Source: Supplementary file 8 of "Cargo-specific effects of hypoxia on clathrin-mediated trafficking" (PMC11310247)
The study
The authors use live cell microscopy and vesicle tracking in a human breast cancer cell line (MDA-MB-231) to ask whether low oxygen (hypoxia) affects clathrin-dependent trafficking, with and without added fluorescent cargo (EGF or transferrin).

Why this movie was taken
It is the example of transferrin-stimulated cells in hypoxia (1% O2); a companion movie shows 21% O2. The cell stably expresses GFP-tagged clathrin heavy chain (green), which can mark clathrin at the plasma membrane, on vesicles and at the trans-Golgi network. Transferrin carrying Alexa Fluor 546 (red) was added for 5 min on ice to stop internalization; cells returned to 37 °C when imaging began. Three panels of the same cell: green, red and merge, judging by their colours; overlap appears yellow. Widefield epifluorescence, one frame per second, printed clock 0 to 119 sec. Experiments ran 80 min; which part this clip covers is not stated. Scale bar 10 µm.

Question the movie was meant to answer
In low oxygen, how are clathrin and transferrin signals distributed, how far do they overlap, and how do the labelled spots behave over time?

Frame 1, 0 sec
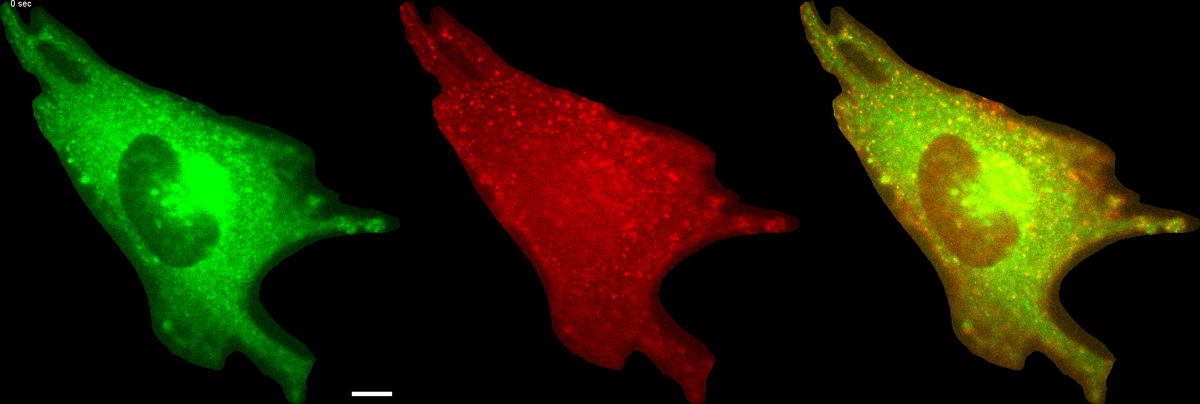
This breast cancer cell is taking up iron through transferrin receptors. Normally, iron-loaded transferrin binds its receptor, AP2 and clathrin gather the complex into a coated pit, dynamin cuts the vesicle free, and the coat is stripped within seconds. Cargo then enters early endosomes, releases its iron in acid, and returns with its receptor to the surface directly or through juxtanuclear recycling endosomes. Clathrin also builds carriers at the trans-Golgi network (TGN). The experiment asks whether 1% O2 alters this traffic.

The cell is spread, with several protrusions. GFP-clathrin is densest in a mass cupped by the indented, clathrin-poor nucleus, most likely the TGN, perhaps with nearby endosomes; fine puncta and a diffuse, probably partly cytosolic, pool fill the rest. Transferrin instead sits in discrete spots scattered through the cytoplasm, plentiful in the broad end beyond the nucleus and present in a protrusion tip, without a matching juxtanuclear cluster. Its haze crosses the nucleus, as expected if widefield collects surface-bound ligand above and below.

Overlap is partial: some spots carry both markers, while others, notably along one margin, are mainly transferrin. The latter could be uncoated endosomes. One frame cannot separate these from surface clusters, and the time since warming is unknown.

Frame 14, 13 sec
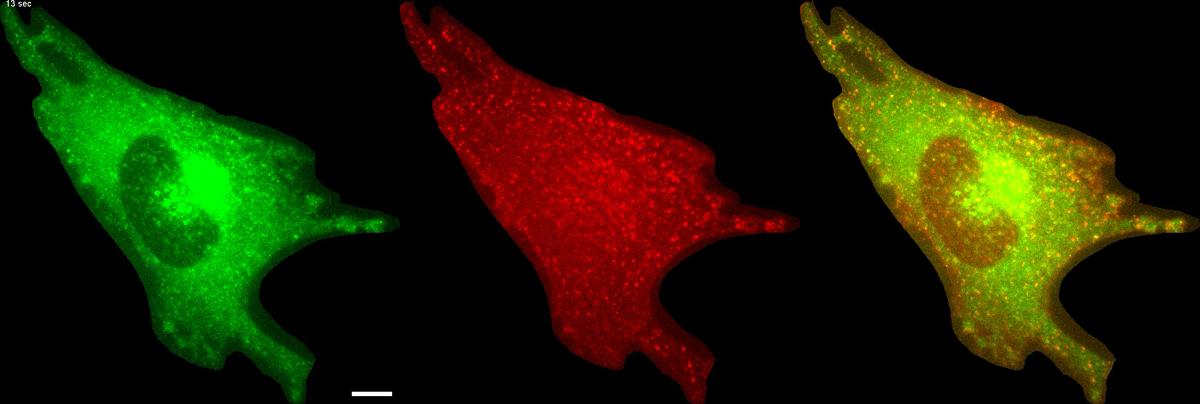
The cell's clathrin and transferrin pattern holds nearly steady for about 11 sec: the juxtanuclear clathrin mass keeps its shape and most larger transferrin spots stay near their places, with no visible net flow toward the nucleus. By 13 sec, fine clathrin puncta appear over the nucleus and transferrin spots sharpen across the whole cell. Such a synchronous change in both markers is best explained by a focus shift, since coated pits usually assemble over tens of seconds and not in unison.

The new plane probably lies nearer the plasma membrane above or below the nucleus, so many of these puncta may be coated pits and receptor clusters, though vesicles in the thin cytoplasm there would look similar. This supports out-of-focus transferrin as a source of the nuclear haze. It also means the earlier concentration of spots in the broad end partly reflected focus. Some spots still carry both markers and others mainly transferrin, so overlap remains partial.

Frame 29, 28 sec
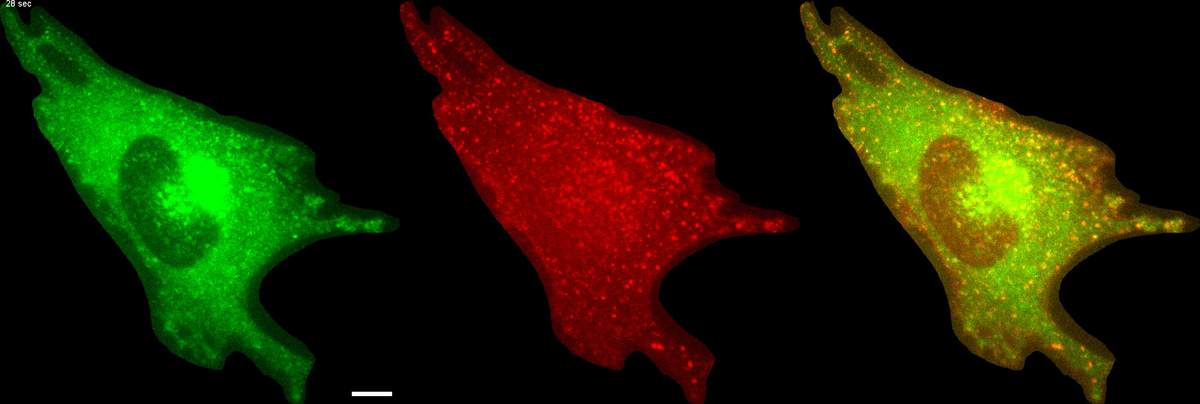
The cell now carries more of its visible transferrin in brighter spots, and in the lower protrusion two carriers can be followed as they join. At about 21 to 24 sec two neighbouring spots lie end to end there; by 25 sec they form one bright, elongated body about 3 µm long that is still there at 28. Early endosomes are known for frequent homotypic fusion tethered by EEA1 (PMC7194439), so fusion is the likely reading, although tight docking below the resolution limit would look the same. Some clathrin brightens on this body by 28 sec, so it may be an endosome that carries a clathrin patch.

The fine speckle over the nucleus stays about as distinct as at 13 sec, so the brighter spots are not simply a return of blur. The main juxtanuclear clathrin mass keeps its shape while small bright elements in the notch rearrange slightly, consistent with mobile TGN carriers or endosomes. Transferrin over that mass has not risen clearly relative to the rest of the cytoplasm, so bulk delivery to a juxtanuclear recycling compartment is not yet seen. Many peripheral spots carry both markers. Without the 21% O2 cell, none of this can be attributed to hypoxia.

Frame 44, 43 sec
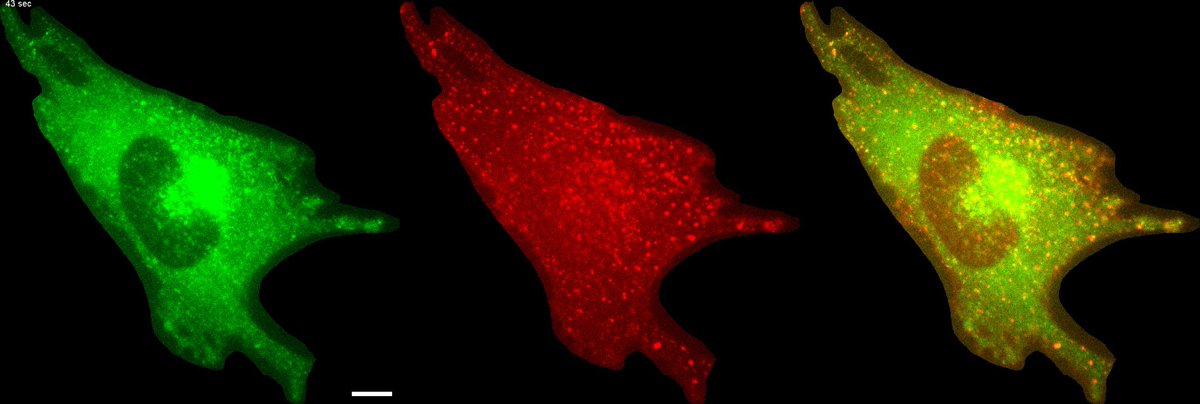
The cell keeps its overall trafficking layout over these 15 sec while the newly joined carrier in the lower protrusion rounds up. It stays elongated, about 3 µm long, until roughly 34 sec, then shortens to about 2 µm by 38 to 43 and remains in place. Two endosomes that fuse would relax into one rounder body like this, although one compartment sliding over another is not excluded. A clathrin spot smaller than the transferrin body becomes clear on it by 43 sec. A large, lasting body with a clathrin patch fits an endosome better than a coated pit: early endosomes are known to carry flat clathrin coats at sorting domains (PMC13522860).

Elsewhere, many larger spots stay near their earlier positions and grow somewhat brighter without losing fine contrast, which fits cargo gathering in fewer endosomes better than defocus.

Transferrin over the juxtanuclear clathrin mass rises by about 2% relative to the rest of the cytoplasm, too little alone to prove delivery to recycling endosomes. The probable TGN keeps its outline while the bright clathrin elements in the notch keep rearranging, suggesting local carrier movement or coat turnover within a stable organelle.

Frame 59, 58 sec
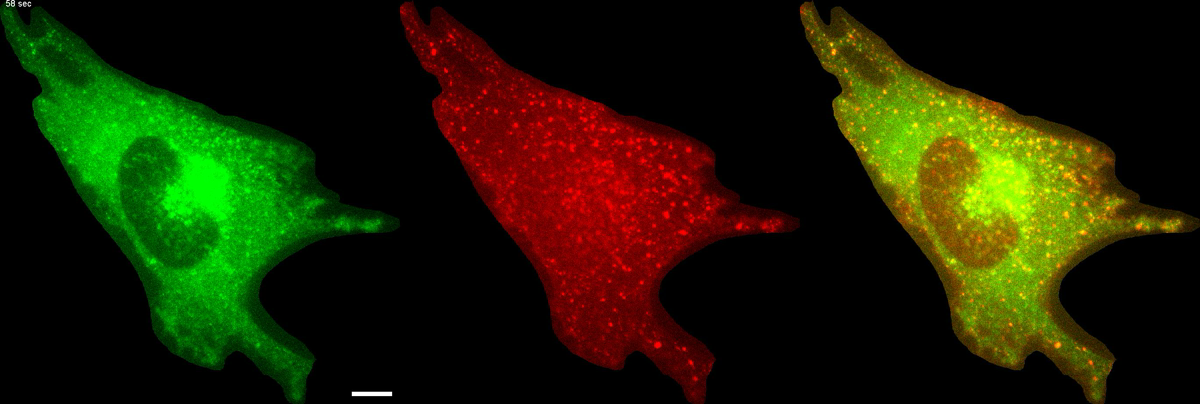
The cell keeps its trafficking layout for another 15 sec, but not every carrier is confined. An elongated transferrin body near the concave edge between two protrusions starts moving inward, covering between 2 and 3 µm toward the juxtanuclear region by 58 sec. Motor-driven transport along microtubules would fit, but neither motors nor microtubules are labelled. In the lower protrusion, the rounded endosome stays put with its clathrin spot, so its rounding was not a passing flicker, and a smaller transferrin spot now lies about 2 µm away.

Transferrin spots are about as numerous as at 43 sec. Transferrin over the juxtanuclear clathrin mass rises slightly while the rest of the cytoplasm dims slightly, so cargo may be starting to collect near recycling endosomes. The clathrin there is so bright that overlap cannot show shared vesicles.

The probable TGN holds its outline while the bright elements in the notch rearrange. A clathrin spot beside the lower nuclear rim has kept its place since the start, longer than a freshly uncoating vesicle should last; a long-lived surface coat or an endosomal clathrin patch would fit.

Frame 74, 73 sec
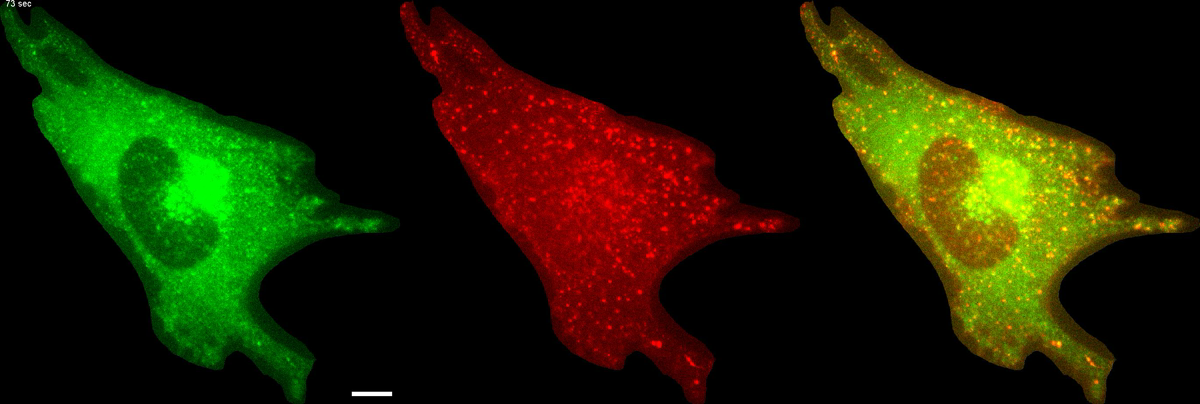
The cell now brings transferrin carriers together in the lower protrusion. A small spot moves up against the rounded, clathrin-bearing endosome by about 62 to 65 sec and stays beside it. Nearer the tip, two spots about 4 µm apart at 58 sec close on each other, and between about 71 and 73 sec they join into one elongated body with a thin tail. The tail suggests a tubule, and the approach followed by contact suggests docking and probably fusion of endosomes. Some clathrin is detectable on this new body too.

The carrier from the concave edge moves on inward by between 4 and 5 µm, so some cargo does travel toward the cell centre. Many larger spots near the upper margin and in the broad end shift only slightly, as expected of tethered or confined endosomes, though some could be surface clusters.

Over the juxtanuclear clathrin mass, the finely mottled transferrin zone gains another 2% or so relative to the rest of the cytoplasm. Fine puncta keep their contrast, so focus does not readily explain this slow gain, which probably includes recycling endosomes near the TGN. The probable TGN keeps its outline.

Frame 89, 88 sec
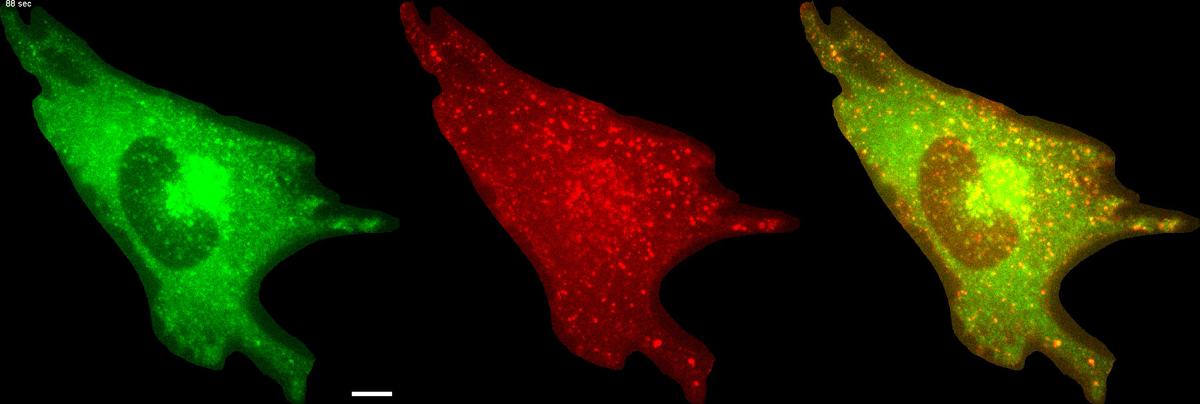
The cell completes two joinings of transferrin carriers in the lower protrusion. The tip-side body does not come apart: it keeps its thin tail until about 80 sec, then shortens into a single rounder body by 88, with total transferrin close to that of the two spots that met. Meanwhile the small neighbour merges into the larger, clathrin-bearing endosome by about 80 sec. Fusion followed by relaxation is now the simplest reading for both, although bright pixels are clipped and two tightly docked endosomes could look alike. A clathrin spot also becomes clear on the tip-side body, again suggesting endosomes with clathrin patches.

Between the upper margin and the nuclear notch, transferrin forms a branched, chain-like array that persists throughout this interval, so contact or tubulation fits better than a chance alignment. The inward-moving carrier continues for between 3 and 4 µm toward the outer side of the clathrin mass.

Over that mass the mottle coarsens and gains nearly 3% relative to the rest of the cytoplasm, while fine puncta elsewhere stay equally sharp. Cargo is probably gathering in recycling endosomes beside the probable TGN, which keeps its outline.

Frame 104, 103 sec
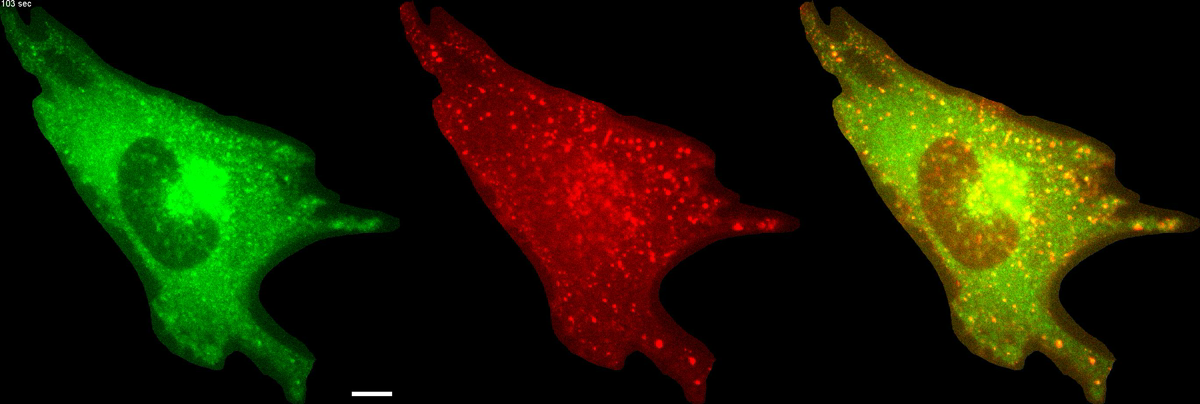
The cell now shows its clearest tubule-like transferrin carrier so far. Near the upper margin, an elongated body turns and stretches from about 95 sec into a curved, then straight profile nearly 5 µm long at 103, shifting inward as it does so. One continuous shape for about 8 sec favours a single tubular endosome. Sorting endosomes are known to send receptor-bound transferrin into such tubules for recycling.

Near the concave edge, three transferrin spots touch at about 92 to 93 sec; one then draws out and moves about 3 µm toward the cell edge by 101. This resembles scission of a recycling carrier, but a spot that brushed past would look the same, and no arrival at the surface is seen.

On the far side of the clathrin mass from the nucleus, several spots draw into an irregular cluster by about 93 to 96 sec, and the carrier from the concave edge reaches its vicinity. A focus change at 97 sec sharpens fine clathrin puncta over the nucleus for a few seconds, yet transferrin over the mass dips only about 1%. Compared with 12 to 14 sec, when similar fine puncta were in focus, the zone is about 9% higher relative to other cytoplasm. Cargo gathering is thus better supported than focus alone.

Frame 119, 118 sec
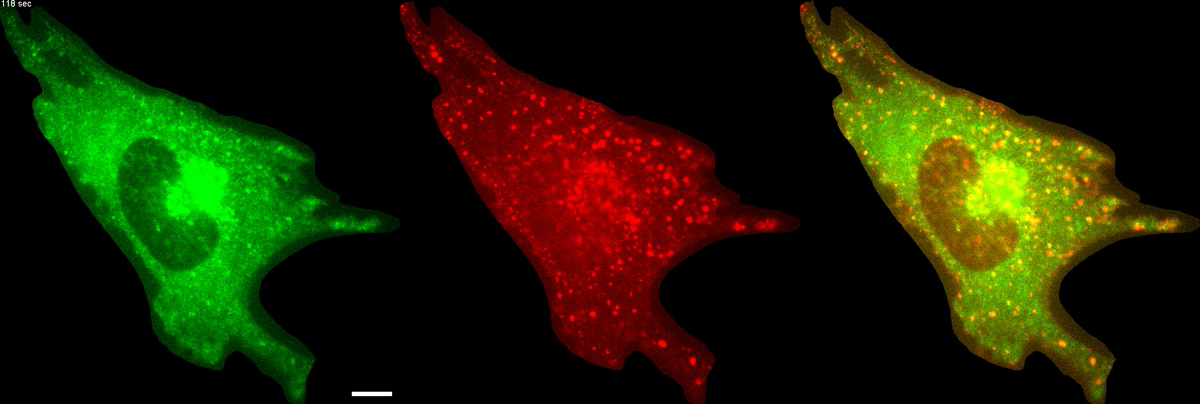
The cell's transferrin tubule near the upper margin proves short-lived. It bends into a hook at about 105 sec and shortens by 107 into a compact body that settles beside another endosome, about 4 µm inward of where the tubule began. The compact body holds most of the tubule's transferrin, so retraction or compaction during inward movement fits better than loss of a large piece by scission. Recycling is therefore not shown. The irregular cluster beyond the clathrin mass persists and brightens, favouring a stable group of endosomes.

The juxtanuclear transferrin zone gains about 2% to 3% more relative to the rest of the cytoplasm. Fine puncta soften over the nucleus from 103 sec, so focus contributes to its more confluent look here. The gain nonetheless continues a slow rise that began about 30 sec into the clip, while the rest of the cytoplasm dimmed, as expected when cargo moves from periphery to recycling endosomes.

Over nearly two minutes in 1% O2, this cell keeps a stable probable TGN and partial clathrin–transferrin overlap while carriers join, reshape and in some cases move inward. Traffic is therefore not arrested, but whether hypoxia changes its rate or distribution needs the 21% O2 cells and vesicle tracking.

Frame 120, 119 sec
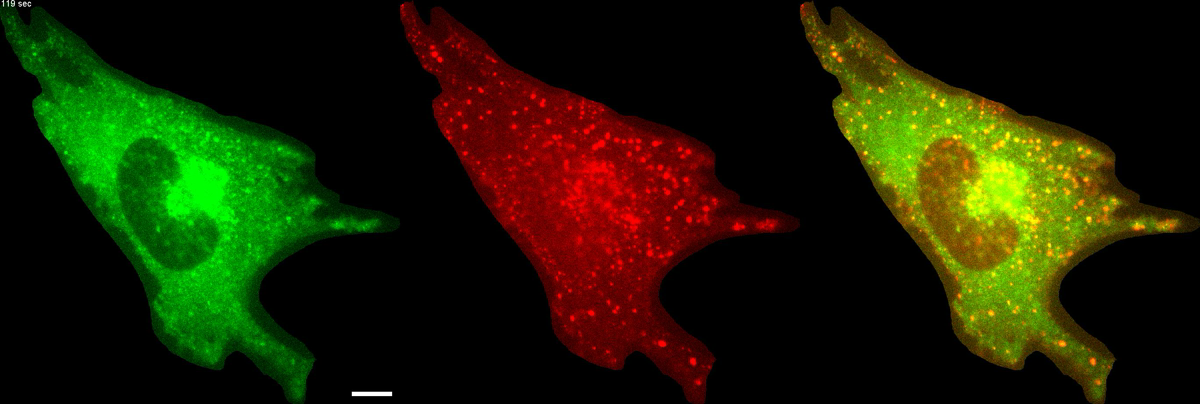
The cell's trafficking layout does not visibly change in this last second. The compact transferrin body between the clathrin mass and the upper margin, the irregular group of endosomes beyond that mass, and the bright endosomes in the lower protrusion all keep their places, as expected if most larger carriers are tethered or confined and moving less than can be resolved in one second.

The mottle over the probable TGN looks slightly crisper, but total transferrin there does not increase, so this small step reflects focus or noise rather than arrival of cargo. It does not undo the slow juxtanuclear gain of the preceding minute and a half, which was gradual and went with dimming of the rest of the cytoplasm. About seven in ten of the brightest peripheral transferrin spots have a clathrin punctum within about 0.5 µm, far above the one in eight expected by chance, but overlap alone cannot tell coated pits from endosomes bearing clathrin patches.

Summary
Transferrin receptors normally carry iron-loaded transferrin into clathrin-coated pits. The vesicles then uncoat and feed early endosomes, which recycle the receptor directly or through juxtanuclear compartments; clathrin also builds carriers at the TGN. Over 0–119 sec in 1% O2, this cell kept a stable clathrin mass in the nuclear notch, most likely the TGN, while small elements inside it rearranged. Focus changed at 12 sec, sharpening both markers, and again at 97 and 103 sec. After 12 sec, transferrin gradually concentrated into fewer, brighter spots. In the lower protrusion, carriers joined and rounded up three times (about 25–43, 62–80 and 71–88 sec), probably by endosome fusion, and the resulting bodies bore clathrin spots. One carrier moved about 12 µm inward from the concave edge between 43 and 97 sec. A tubule nearly 5 µm long near the upper margin (about 95–105 sec) moved inward and compacted. From about 30 sec, transferrin over the clathrin mass rose slowly, about 14% relative to the rest of the cytoplasm by 118 sec.

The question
The movie answers partly. Clathrin is concentrated beside the nucleus, with puncta elsewhere; transferrin sits in scattered spots and increasingly in a mottled juxtanuclear zone. Overlap is partial and shows no steady fall: roughly 55–80% of the brightest peripheral transferrin spots have a clathrin punctum within about 0.5 µm, against about 12% by chance. Overlap over the clathrin mass cannot show shared vesicles. Most larger spots shift little, but some travel, join or elongate; no coated pit can be followed through uptake. The stage after warming is unknown. In the companion 21% O2 cell, transferrin already has a juxtanuclear cluster at 0 sec and shows no sustained rise. One cell each, possibly at different stages, cannot show a hypoxia effect.

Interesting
First, transferrin gathers over the probable TGN throughout the last 90 sec. This is probably filling of recycling endosomes; confidence is moderate, because the rise holds at similar focus (12–14 against 97–99 sec), but widefield cannot exclude deeper movement. In fibroblasts, transferrin enters perinuclear endosomes at 3–5 min and the recycling compartment at 8–10 min (PMC8946653), so this cell may be some minutes past warming. Confocal stacks with Rab11 and a TGN marker, under focus lock, would test it.

Second, transferrin endosomes join, round up and carry a lasting clathrin spot. I am fairly sure of the joining and the clathrin, less sure that membranes fuse. Early endosomes are known to fuse often (PMC7194439) and to bear clathrin coats at sorting domains (PMC13522860). Faster confocal imaging with EEA1 and Hrs, and with SNX4 or Rab4 for the tubules, would help.

Third, an oval zone in the upper protrusion stays poor in both clathrin and transferrin throughout, whereas transferrin haze crosses the nucleus. It could be a vacuole or a thin region, less likely a nuclear fragment. Its persistence is clear, its identity a guess. DNA and membrane dyes, a fluid-phase dextran and z-stacks would distinguish these.

